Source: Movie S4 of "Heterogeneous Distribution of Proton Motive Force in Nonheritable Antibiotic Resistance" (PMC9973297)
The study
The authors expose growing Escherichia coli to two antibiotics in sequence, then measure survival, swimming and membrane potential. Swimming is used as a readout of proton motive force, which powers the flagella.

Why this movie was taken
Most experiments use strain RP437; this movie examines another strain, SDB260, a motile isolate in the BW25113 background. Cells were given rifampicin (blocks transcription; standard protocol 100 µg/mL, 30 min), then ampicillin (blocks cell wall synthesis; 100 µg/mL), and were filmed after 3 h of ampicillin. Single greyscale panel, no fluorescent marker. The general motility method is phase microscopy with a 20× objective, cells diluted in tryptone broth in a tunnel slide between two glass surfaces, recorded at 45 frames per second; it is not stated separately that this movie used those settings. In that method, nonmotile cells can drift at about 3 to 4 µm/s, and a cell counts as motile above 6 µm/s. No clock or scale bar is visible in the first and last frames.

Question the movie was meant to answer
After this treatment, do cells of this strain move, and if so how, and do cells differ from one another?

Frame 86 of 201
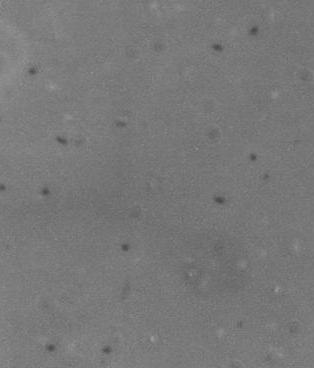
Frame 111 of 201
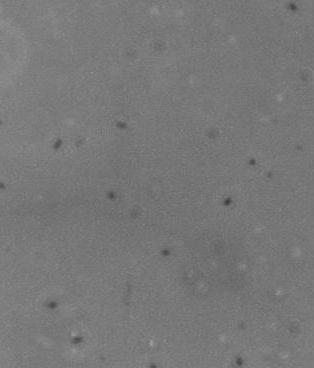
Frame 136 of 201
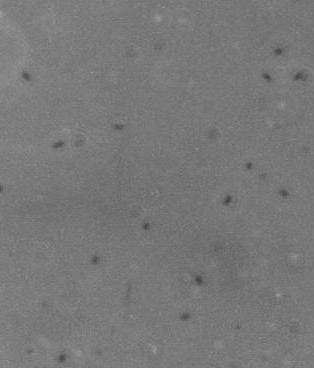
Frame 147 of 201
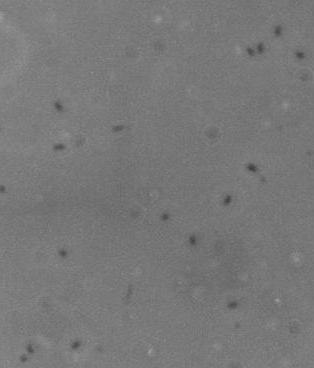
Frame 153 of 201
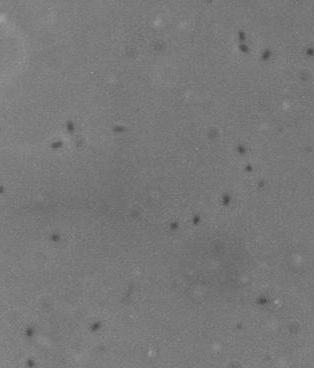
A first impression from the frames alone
Single cells lap in closed clockwise circles for the whole second field, each with its own characteristic loop size. Linking positions across the sheets, the small mid-field cell appears to make about two and a half clockwise laps (about 50 frames per lap, loop about 4 body lengths across) with no stop. The neighbour to its left makes nearly two laps (about 75 frames, about 8 lengths across). The lower-left cell makes about two (about 50 frames, about 5-6 lengths, widening on the second lap). These are rough readings, and links through the crossings near frames 126-132 and 189-195 rest on continuity. Circling near glass is established. What stands out is that each cell roughly keeps its own radius over successive laps, which points to a lasting cell property such as body length, flagellar number or height above glass. Earlier notes mention only arcs and one full circle. Laps without interruption also imply thrust was maintained for about 3 s, if filmed at 45 fps. Circling traps cells at the surface, so it would also lower net displacement in any motility readout.

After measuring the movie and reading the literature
Three surviving bacteria circle, roughly keeping their radius
After two antibiotics, three of 14 moving E. coli tracks in the second field make about two or more clockwise loops, each with its own average loop size, which is ordinary swimming near glass already described for untreated E. coli.

Do cells that survive rifampicin then ampicillin swim in repeated circles, each with its own size? Three of the 14 moving tracks in the second field do. The small mid-field cell turned 953 degrees clockwise on screen, with laps of 52 and 51 frames and radius about 20 pixels. Its left neighbour turned 697 degrees, laps near 70 frames, radius about 36 pixels. A lower-left cell turned 831 degrees at 24-28 pixels, widening slightly. None stopped. The crossings that worried the first reader are clean; another, at frames 139-142 in the lower left, rests on continuity.

The tests that would show a lasting cell property (untreated cells, height above glass, flagellar number, many more laps) cannot be run on these movies. What can be said is narrower: over about two laps the three cells differ from each other more than from themselves (ICC 0.72). Across 11 tracks in this movie curvature ICC is 0.87, but part of that is the contrast between circlers and near-straight swimmers; among five circlers it is 0.65. The left cell's half-lap radius swings from 25 to 45 pixels, so only its lap average is steady, and the centres wander, so loops are not closed.

In AW405 after the same treatment, handedness repeats (29 of 30 tracks clockwise). Persistence repeats only in part: ICC is 0.75 when tracks with stops are left out, 0.03 with one further track that swims and then wiggles in place, and 0.11 among five circlers. Split-half rho stays 0.75-0.79.

Ordinary near-wall hydrodynamics explains this: a rod with a counter-rotating flagellar bundle swims in one-handed circles beside glass. Slower cells curl more tightly in both strains. Body length, one suggested cause, is not supported, though lengths are barely resolved; a steady height is as likely as a fixed cell property. Nothing ties it to the antibiotics. Continuous swimming implies sustained motor power, which restates the paper's point. The suggested 3 s is unsafe, since 45 fps would imply implausible speeds unless the scale differs (inference).

The paper neither discusses loops nor plots trajectories (figures). Its speeds are frame-to-frame, so circling would hardly bias them. PMC6739365 already fits an angular speed to each of 85 untreated E. coli trajectories and names intercell variability and wall distance as the sources of spread. The observation is real and ordinary.

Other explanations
1) Identity swaps make false laps: rejected for small and left cells; about 10% for the lower-left cell at 139-142.
2) Bulk flow or stage drift shapes the loops: speed against heading shows little flow (R2 0.02-0.08, at most 0.15 px/frame) although a drift term does lower the fit error (rms 13.1 to 5.3 px for the left cell); constant flow is therefore not the whole story, about 15% that it matters.
3) Tethered rotation: rejected for the three cells, whose loops are 17-40 px in radius. It does affect S3 track 57.
4) Steady height above glass, not a cell property: about 50%, cannot be excluded.
5) Selection: the persistence partly reflects contrast between circlers and near-straight swimmers; among circlers alone ICC is 0.65 (5 S4 tracks) and 0.11 (5 S3 tracks). This weakens the general claim.
6) Treatment sets the radii: about 5%, no control.

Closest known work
Nearest: PMC6739365 (opened). Untreated E. coli near smooth glass make long circular trajectories; an angular speed is fitted to each of 85 trajectories (0.8+/-0.5 rad/s, 0 to 2.5), the spread being put down to 'intercell variability and distance variations of the cells from the two surfaces'. Same: per-cell circling rate and its spread, and both causes. Different: no antibiotic, other strain, no lap-by-lap comparison in the passages read. Left as new: only lap-by-lap radii of three antibiotic-treated cells.
PMC13078776 (opened): clockwise circlers, radius distribution of 382 trajectories, peak about 10 um; chemotaxis question.
PMC12442700 (opened): low-tumble E. coli circle at the surface, some beyond 207 s; radius is a model parameter.
PMC4438609 (opened): simulations; curvature depends on body shape, gap and slip.
PMC5155295 (abstract only): Pseudomonas trajectory classes near glass.

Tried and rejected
Trochoid fits (circle plus constant drift): rms falls to 5-8 px, not to the noise level. Radius against body length: no significant link. S4 track 46 (1,078 deg): radius jumps 16 to 41 px in a crowd, probable swap. S3 track 11 (781 deg): sits still for 30 frames first. Test of whether curvature differences grow with lag within a cell: S4 shows no growth over lags 1-5 (7.8, 7.2, 8.0, 5.1, 5.3 x0.001 per px; n 15 to 3), too few to call. Dropping the no-stop filter: S4 ICC unchanged, S3 ICC collapses to 0.03.

